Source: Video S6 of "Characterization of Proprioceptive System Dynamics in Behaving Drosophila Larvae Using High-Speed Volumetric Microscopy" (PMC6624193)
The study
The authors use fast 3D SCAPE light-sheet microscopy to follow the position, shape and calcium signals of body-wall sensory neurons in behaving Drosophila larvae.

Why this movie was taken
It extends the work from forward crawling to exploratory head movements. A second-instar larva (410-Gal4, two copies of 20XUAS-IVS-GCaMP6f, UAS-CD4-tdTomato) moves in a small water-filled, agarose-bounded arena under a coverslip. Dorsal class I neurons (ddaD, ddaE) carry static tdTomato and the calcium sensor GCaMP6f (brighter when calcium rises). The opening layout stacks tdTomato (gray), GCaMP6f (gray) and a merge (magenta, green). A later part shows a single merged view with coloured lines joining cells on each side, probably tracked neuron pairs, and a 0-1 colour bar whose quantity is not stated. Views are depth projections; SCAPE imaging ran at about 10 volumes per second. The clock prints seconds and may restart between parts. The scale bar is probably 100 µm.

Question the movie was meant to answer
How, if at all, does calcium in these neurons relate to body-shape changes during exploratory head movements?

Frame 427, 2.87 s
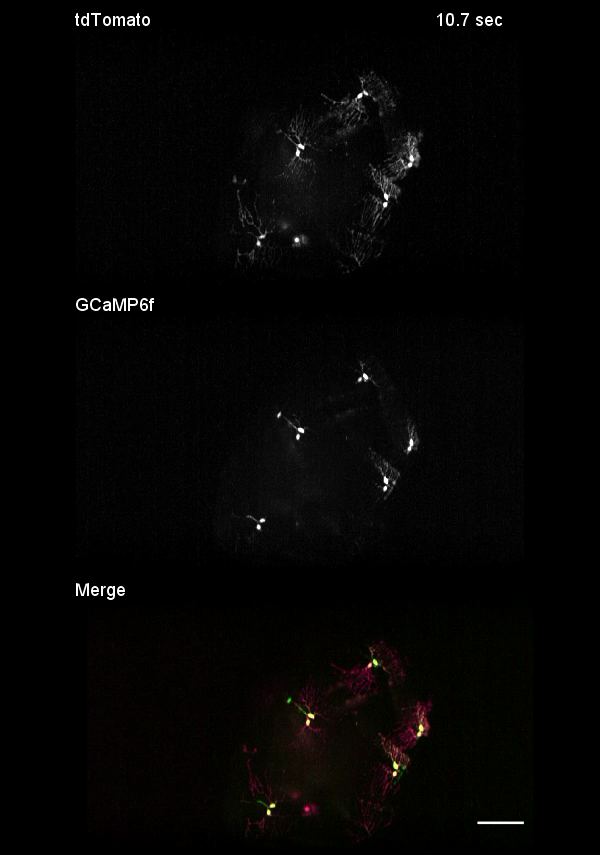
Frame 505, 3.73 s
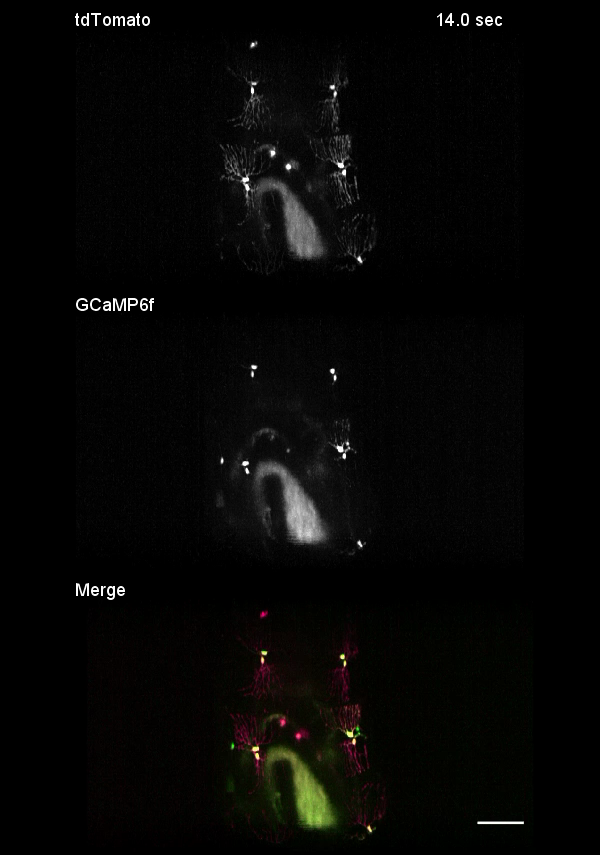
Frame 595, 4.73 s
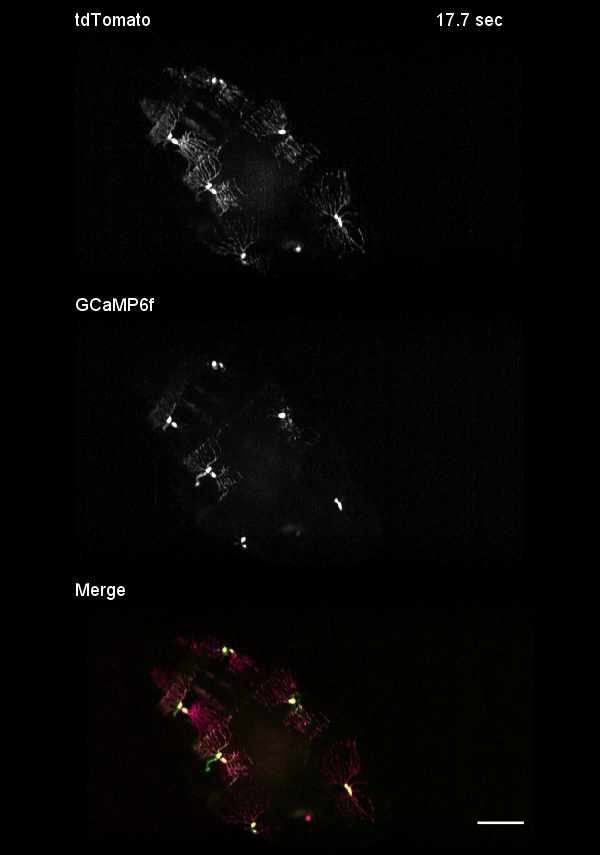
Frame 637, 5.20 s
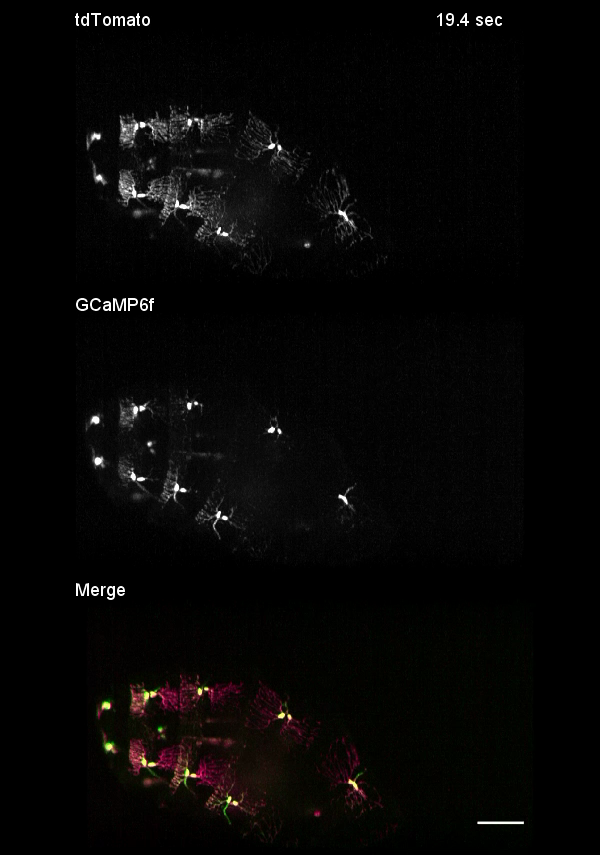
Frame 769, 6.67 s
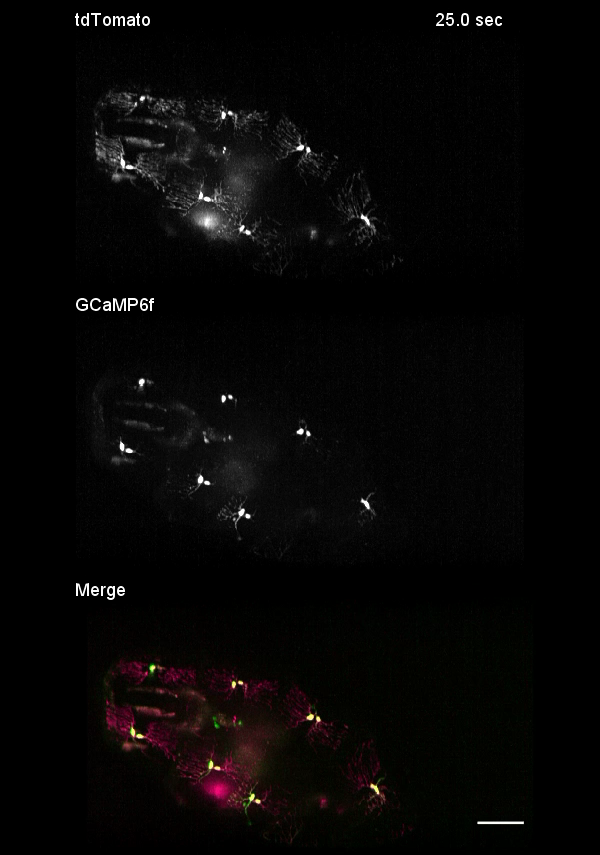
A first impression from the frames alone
Rear outer proprioceptors light up when the larva releases a head sweep. Seen: the usually quiet fourth cluster on the outer flank gains GCaMP6f in comb-like rear dendrites or processes as bends are released, strongly at 4.8 s and 43.6 s, faintly at 33.8 s, and in the overlay near 10.5 s (about 12.9 s on the first clock). At 43.6 s the opposite fourth cluster also shows some. The gut or midline spots are moving forward at these moments. Earlier notes treated these as isolated exceptions. Inference: a posterior contraction may pressurise the body cavity and re-extend the head, and these neurons report it. Larvae are known to have a hydrostatic body, but this movie does not show the posterior contraction.

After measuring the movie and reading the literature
Rear body sensors brighten as rightward bends end
In one fly larva, a body-position sensor just behind the bend brightened in 4 of 4 releases of a rightward head sweep but showed no extra rise in the single leftward release, probably because the body wall behind it was contracting, which the movie does not show directly.

What counts against a broad claim comes first. This is one larva with four rightward releases and one leftward release. The leftward one shows no extra rise: right A2 averages 0.35 in the hold and 0.35 at release. The signal is not confined to the outer side, since the inner A2 also reaches about 0.9 in two of four rightward releases, nor to release, since hold activity occurs in three of four right bends.

What survives is real. Behind the T3 and A1 cells that the paper measured sits a further pair, which I take to be A2. Its rear-facing comb, in the position of ddaE's branches, brightens as rightward bends are let go. The same branches are seen in static tdTomato before they light. With gut masked, the left A2 ratio goes from hold to peak 0.32 to 1.14, 0.16 to 0.94, 0.40 to 0.69 and 0.02 to 1.04, in 4 of 4 releases, with half-rise 0.4-0.8 s after the return swing begins. Straight rest gives zero. tdTomato changes much less, at most 1.5-fold. Only release 4 shows the decay; in the others the cell leaves view.

The likely cause is contraction at the rear of A2. The arbor shortens in projection as calcium rises in all four events, though by only 2 px in the fourth (rho -0.53 to -0.86), while A1-A2 spacing does not shorten. ddaE is known to fold and fire first as contraction enters a segment, and muscle imaging shows turns being completed by peristalsis. Two-sided lighting fits that better than a one-sided release signal. But right A2 was active through the left hold with its arbor almost full length, so shortening does not explain all activity, and projections cannot tell folding from tilt. Muscle, most of A3 and everything behind it are unseen.

The reader's hydraulic idea is untested. Midline spots move forward in each release, but calcium does not consistently lead them: in release 2 they had moved by onset.

The paper measures T3 and A1 only, in Fig. 5 and in its geometric model; the supplementary figures cover crawling. Data S1 and He et al. were not read. I conclude that the observation is real for rightward releases in this animal, apparently unreported, and an expected instance of contraction sensing. More sweeps in both directions, with the whole body in view, are needed before calling it a release signal.

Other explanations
1. A two-sided peristaltic contraction entering A2 (a form of the best explanation): about 45% overall. For: inner A2 lights strongly in 2 of 4 releases; published turns finish with peristalsis from the tail or the bend; A1 rear branches light after A2 in release 4. Against: in release 2 T3 lights while A1 does not; no wave is followed through the body.
2. Signal belongs to the bend or posture, not its release: about 20%. For: hold activity in 3 of 4 right bends and throughout the left hold, correlation with position rather than speed, 0 of 1 left release. Against: a further 1.7- to 6-fold rise in releases 1-3, near-zero hold in release 4, and zero at straight rest.
3. Focus, tilt or image edge: about 8%. For: the cell is near the edge and tdTomato rises up to 1.5-fold in release 4. Against: GCaMP rises far more, and branches seen in tdTomato but dark in GCaMP then light in place.
4. Internal pressure or gut pushing deforms the arbor: about 7%. For: midline spots advance in all releases, before the calcium half-rise in release 2. Against: in release 1 calcium clearly precedes the spots.
5. Gut autofluorescence: under 3% for the peaks (comb shape, gut mask). It did cause a false 50-60 s rise in my first measure.
The percentages for 1 and the best explanation overlap.

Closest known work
Nearest: PMC6624193 (source, passages opened). Same: class I neurons brighten with contraction and folding, in crawling and in head sweeps; ddaE before ddaD in crawling. New here: A2 ddaE in 4 of 4 right-bend releases of the same larva, cells the paper did not measure.
PMC3156121 (opened): head sweeps bend T3-A3, centred on A1; peristalsis from the tail or the bend completes the turn. Same: a contraction in this region as a turn ends is expected. Differs: no sensory recording.
PMC7837678 (abstract only): comb-shaped vpda dendrites and contraction; ventral cell, crawling.
PMC4446794 (abstract only): networks for exploratory turning; no proprioceptor recording in the abstract.
He et al., the companion study named in the source, was not found by search and not read.

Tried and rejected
Unmasked arbor ratio: false rise at 50-60 s from gut. Soma ratio: saturated. Locking to unbending speed: r -0.06 to 0.67, rejected. Mirror test on the left bend: no extra rise. Outer-flank exclusivity: rejected, the inner A2 also lights. Release exclusivity: rejected, hold activity. Shortening as a necessary condition: not upheld in the left hold. Backward shift of A2: 3 of 4 only. Right-arbor length after 26 s looks short with a low ratio, but edge and gut mask make it unreliable. Calcium before midline advance: not consistent across releases. Direct A2-A3 length: not measurable in most frames. First alignment script returned nothing, redone.

